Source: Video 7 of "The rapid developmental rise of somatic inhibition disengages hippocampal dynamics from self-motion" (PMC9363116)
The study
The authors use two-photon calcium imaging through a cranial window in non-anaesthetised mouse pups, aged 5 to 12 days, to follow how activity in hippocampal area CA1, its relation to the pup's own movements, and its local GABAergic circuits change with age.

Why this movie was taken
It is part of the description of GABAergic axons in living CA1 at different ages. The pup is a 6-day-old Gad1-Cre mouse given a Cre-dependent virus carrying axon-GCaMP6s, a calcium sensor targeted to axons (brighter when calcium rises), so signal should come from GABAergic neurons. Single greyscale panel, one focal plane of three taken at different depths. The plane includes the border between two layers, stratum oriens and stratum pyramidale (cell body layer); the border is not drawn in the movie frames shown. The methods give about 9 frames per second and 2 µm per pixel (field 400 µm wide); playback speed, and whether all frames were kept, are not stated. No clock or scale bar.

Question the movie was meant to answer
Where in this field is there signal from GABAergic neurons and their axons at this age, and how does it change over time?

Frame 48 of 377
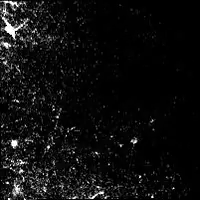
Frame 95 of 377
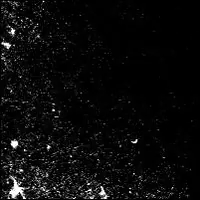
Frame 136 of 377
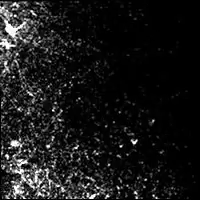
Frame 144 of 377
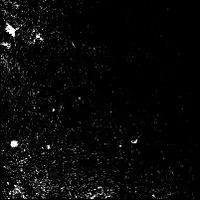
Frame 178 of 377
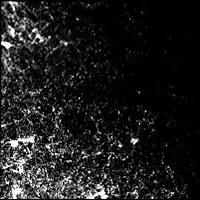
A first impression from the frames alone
An isolated site deep in the sparse territory lights up repeatedly, so the late 'rod' is not a one-off. My notes treated the short rod at 366-367 as a single late event. The contact sheets show faint signal within about 10 µm of that place at 11 (short rod), 140, 205, 210, 227, 235, 237, 260, 295, 358 and 377, with near-darkness around it. Many of these frames fall in or just after shared episodes, but 11 is a lull and 366-367 come in a decline. A labelled GABAergic neurite or dim out-of-focus soma therefore probably sits well inside the presumed cell-body layer and is intermittently active (inference). That weakens 'few labelled axons' as the whole explanation for the darkness there and shows that an early axon can be isolated rather than part of a front advancing from oriens.

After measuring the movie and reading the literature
Two active spots in a "silent" cell layer
In a movie cited as showing no signal from inhibitory nerve cells in the hippocampal cell-body layer of a 6-day-old mouse, one fixed place well inside that layer brightens about 14 times, mostly together with the rest of the field, and proves to be two neighbouring structures.

The movie shows GABAergic neurons of one 6-day-old pup, filled with an axon-targeted calcium sensor, at the border of stratum oriens and the pyramidal cell layer. The first reader saw a spot in the dark part of the field that lights repeatedly and suspected an isolated early axon.

Whether it is an axon, or isolated, cannot be tested here: that needs raw stacks. Axial motion was not measured directly either.

The spot is real. It is 5.8 times brighter than its surroundings on average and above threshold in 113 of 377 frames, against at most 16 in 31 background-matched controls. It holds position to about 2 µm. Of the reader's 13 frames, 7 are clear, 4 weak and 2 at baseline.

The reader merged two objects. A blob of about 12 by 7 µm gives 14 events; a rod 14 µm away gives 4 (226-229, 261-263, 271-275, 357-377). Parts of the same object correlate at 0.55-0.88 once the global signal is removed; blob and rod at 0.13-0.20. They are therefore distinguishable, but not independent: 3 of 4 rod events overlap a blob event, though 10 of 14 blob events lack the rod. The rod is also less exceptional: before frame 365, 2 of 31 deliberately chosen bright spots match it.

Activity mostly follows the field: 12 of 14 blob events lie near one of 17 shared peaks, with r=0.64 overall. Two blob events (11-13, 116-118) fall in lulls, and 15 quiet frames are above threshold against none in controls.

The likeliest reading, inferred, is a dim or defocused interneuron soma or proximal process with a neurite beside it. One cell seen in two compartments remains possible. The territory is dim rather than empty: averages show other fibres, spots and a soma with a process there, and fine structure repeats between movie halves (r=0.80 even 80-110 pixels past the line).

The paper's drawn border places the blob about 117 µm inside the pyramidal layer, and a faint unlabelled spot appears there in the printed panel. Yet the text cites this movie for "no fluorescent signal before P9" in that layer. Taken literally this is too strong; the intended point, no dense axonal meshwork yet, is not challenged by one site.

GABAergic elements here are expected: the paper shows labelled somata in the layer and sparse synaptotagmin-2, and CB1R-positive terminals increase there from P5 to P10 (PMC8349015). What remains new is one active site in one movie: a small correction.

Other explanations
1. Noise, compression or display artefact: for the site, 0 of 31 matched controls come near; about 3%. For the rod before frame 365 the case is weaker, since 2 of 31 hand-picked bright spots equal it, so it is one of several small puncta there.
2. Movement into focus: fixed bright bodies show little matching change once global signal is removed (0.13, 0.03, 0.03 for blob; -0.04 to -0.13 for rod). Not a direct axial measure, and one brightness-area trace follows the global signal (0.88); about 7%.
3. Out-of-focus spill of shared signal: fits 12 of 14 blob events being near global peaks, but not the 5.8-fold local contrast or 15 quiet frames versus 0 in controls; about 6%.
4. Blob and rod as soma and dendrite of one cell: for, 3 of 4 rod events overlap a blob event; against, between-object r 0.13-0.20 versus 0.55-0.88 within, and 10 of 14 blob events lack the rod. Compartments can differ; about 35%.
5. An axon passing through with several boutons: co-active places (129,48; 116,58; 99,50) depend on the last 13 frames and, at 0.42-0.47, fall below the shifted-trace 95% level of 0.53; a distant spot (56,17) reaches 0.60. About 20%.
6. Leaky expression in a pyramidal cell: untested; about 5%. Rivals 4-6 overlap.

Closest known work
Nearest: PMC9363116 (opened), the source: GABAergic somata in CA1 pyramidale at P5-P7 and sparse early Syt2. Same: GABAergic elements in the layer before P9. Differs: denies axon-GCaMP signal there and does not analyse this site.
PMC8349015 (opened): fixed mouse hippocampus; CB1R+ terminals mostly in radiatum at P3-P5, increasing in pyramidale P5-P10. Same: GABAergic terminals entering the layer near P6. Differs: no live activity, one interneuron class.
PMC7486410 (opened): early-born GABA cells in oriens and in or around pyramidale (layers counted in adults), long axons in developing CA1. Differs: other label, no P6 axon imaging.
Left as new: only that this movie itself contains a recurrently active labelled site beyond the drawn line. Jiang 2001, Marty 2002, Morozov and Freund 2003 are cited by the paper; not opened.

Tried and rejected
"Largely separate activity" of blob and rod: narrowed, since 3 of 4 rod events overlap a blob event. Rod as unique in the dark area: not before frame 365 (2 of 31 chosen controls equal it). Rod as part of a beaded axon: mostly below the shifted-trace threshold. Focus change as cause: no matching change in fixed bodies, axial motion not measured directly. Matching the site to the other two depth panels: no convincing alignment. Frames 235 and 237 as events: baseline. First control set of 135 discs overlapped and included darker places; replaced by 31 matched ones. Video 1 as control: not comparable.

